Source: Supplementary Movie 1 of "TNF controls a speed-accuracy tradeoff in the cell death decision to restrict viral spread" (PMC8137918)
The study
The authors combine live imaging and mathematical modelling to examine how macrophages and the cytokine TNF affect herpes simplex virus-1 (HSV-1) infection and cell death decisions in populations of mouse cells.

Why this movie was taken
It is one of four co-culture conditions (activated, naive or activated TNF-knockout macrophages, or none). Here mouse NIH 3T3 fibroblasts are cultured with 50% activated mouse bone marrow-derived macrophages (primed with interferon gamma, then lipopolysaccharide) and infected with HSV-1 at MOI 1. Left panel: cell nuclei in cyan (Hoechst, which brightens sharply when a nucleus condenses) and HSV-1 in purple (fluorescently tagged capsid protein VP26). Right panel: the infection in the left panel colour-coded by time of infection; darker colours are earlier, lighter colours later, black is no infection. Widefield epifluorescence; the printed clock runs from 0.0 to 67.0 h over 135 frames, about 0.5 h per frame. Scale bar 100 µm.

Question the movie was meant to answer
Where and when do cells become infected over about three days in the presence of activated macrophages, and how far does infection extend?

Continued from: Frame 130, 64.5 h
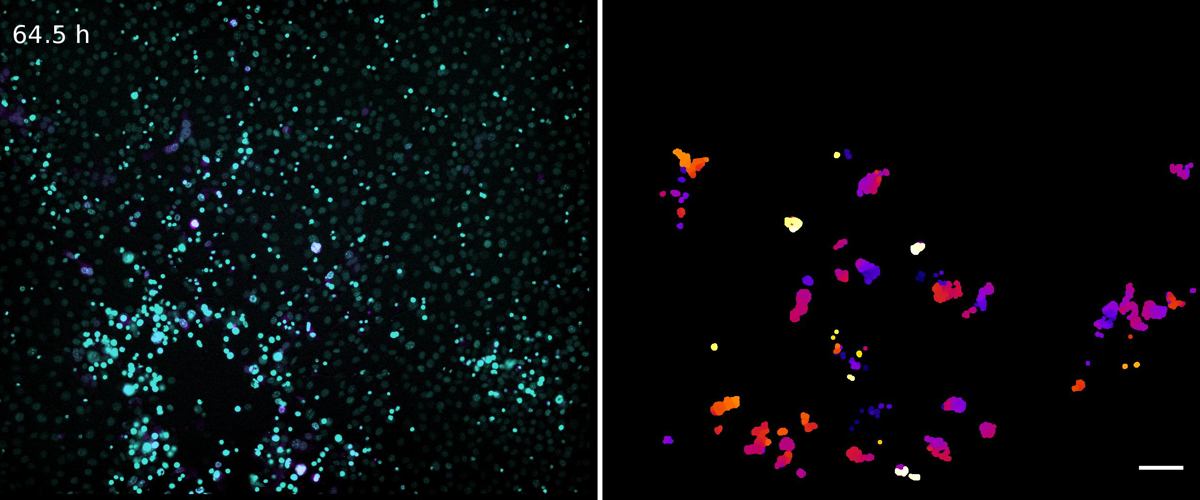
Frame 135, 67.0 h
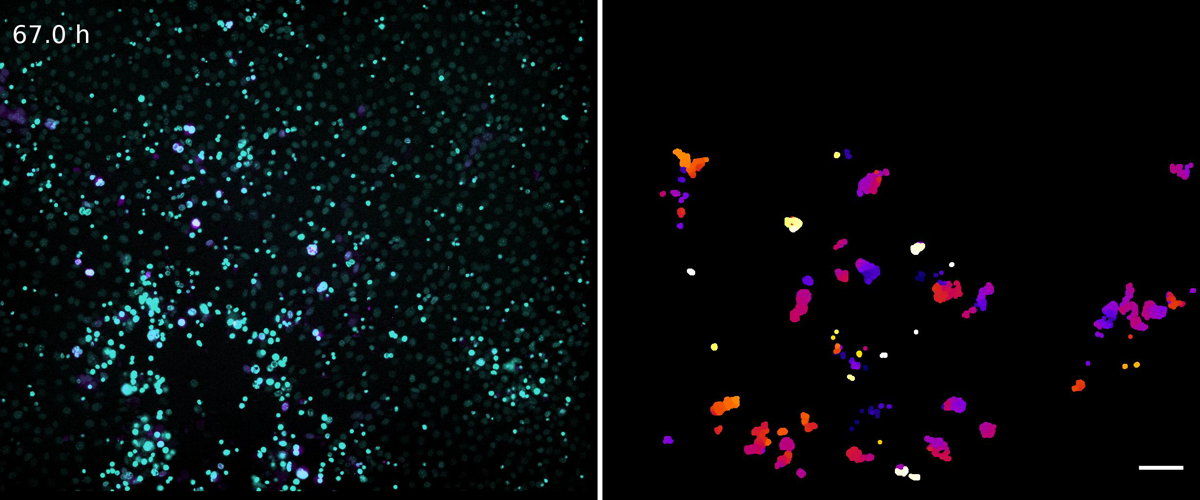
The second line of foci in the upper left layer is now dying, so late infection there ends in the same rapid collapse as before. The elongated VP26-positive group above the plaque contracts from 65 h and forms compact, Hoechst-bright bodies by 66 h, about 4 h after capsid protein was noted. A pale cluster to its left stays diffuse until 66 h, then condenses by 66.5–67 h. Lower down, a stretched VP26-positive cell or pair shortens into two compact bodies by 66.5 h and is mapped only around collapse, again dating infection late.

A pale VP26-positive group has also strengthened in the upper right layer, probably a young focus, so containment is weakening there too. Most nuclei nevertheless remain intact and VP26-negative at 67 h. The map ends at about 4% of the field here, against 27–29% in the companion movies with no macrophages, naive macrophages or activated TNF-knockout macrophages, where infected and condensed cells fill the layer. Activated macrophages therefore appear to slow spread in a way that needs their TNF, though each condition is one field. The map leaves most upper-layer infections unscored, so it understates the final extent here.

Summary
HSV-1 uses fibroblasts to make capsids, then kills them, while activated macrophages sharing the dish restrict its spread. The layer starts intact, and its faint early VP26 signal, absent from the macrophage-free companion movie, is probably macrophage-associated rather than new capsid protein. By 3.5–8 h a few scattered cells show convincing late infection. Most foci then follow one sequence: nuclei crowd and pale, gain VP26, and after several hours collapse together into a Hoechst-bright mass, as expected if neighbours fuse into syncytia. Collapse usually takes under an hour and the masses later fragment, roughly 3–13 h afterwards where followed.

New foci arise mainly from 8 to 27 h, across the middle and lower layer. Spread then slows to the edges of old foci until about 43 h. From about 39 h cells without detectable VP26 also condense around the lower-left focus, which from 47 h expands and hollows out as a plaque. From 55 h VP26 appears hundreds of micrometres ahead in small multinuclear groups, and by 67 h young or dying foci dot the upper layer, although most nuclei remain intact and VP26-negative.

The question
The movie answers this, with limits. Late infection begins in scattered foci by 8 h, occupies the middle and lower layer by 16–27.5 h, stays largely local until about 43 h, then spreads outward from the lower left (51.5 h) into the upper layer (67 h). The map reaches about 3% of the field by 34.5 h and 4% by 67 h. The companion movies without macrophages, with naive macrophages or with activated TNF-knockout macrophages start as sparsely or nearly so (0.3–1.5% at 8 h, 0.5% here) but reach 27–29%. Activated macrophages therefore appear to limit secondary spread more than first infection, and their TNF seems necessary; one field per condition is compared. VP26 misses early or blocked infection, and the map omits faint cells, dates some near collapse and counts drifting dead masses, so its extent and timing are approximate.

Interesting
First, nuclei crowd before VP26 is visible, then condense together. This suggests early fusion and one death decision per syncytium. The macrophage-free movie shows the same crowding, and some groups there also collapse about 6 h after VP26, so neither step requires macrophages. I am fairly confident of the order, moderately of fusion. Membrane labels or mixed-colour fibroblasts would test fusion; caspase and MLKL inhibitors would identify the death pathway.

Second, many condensed nuclei around the foci lack VP26, about fifty at the lower left by 51.5 h, most too large to be macrophages. Among comparable large bright nuclei across the field at 43 h, fewer than a tenth are VP26-positive here, against about 70% without macrophages. TNF may kill neighbours that are uninfected or not yet making capsids, a firebreak paid for with tissue. VP26-negative condensation is clear for one nucleus followed through it; some others may have leaked their VP26, and the cause is speculative. An early-gene reporter, a death dye and TNF blockade would separate bystanders from early-infected cells.

Third, containment differs by place and time. The right-hand focus keeps a few VP26-positive nuclei until about 43 h, then loosens without regrowth, whereas the lower-left focus expands and seeds distant foci from 55 h. Macrophage protection may wane, or virus may accumulate past a local threshold. Confidence is moderate for the timing, low for the cause. Fresh activated macrophages or cytokine at 40 h would test waning; neutralizing antibody or a viscous overlay would test spread through the medium.

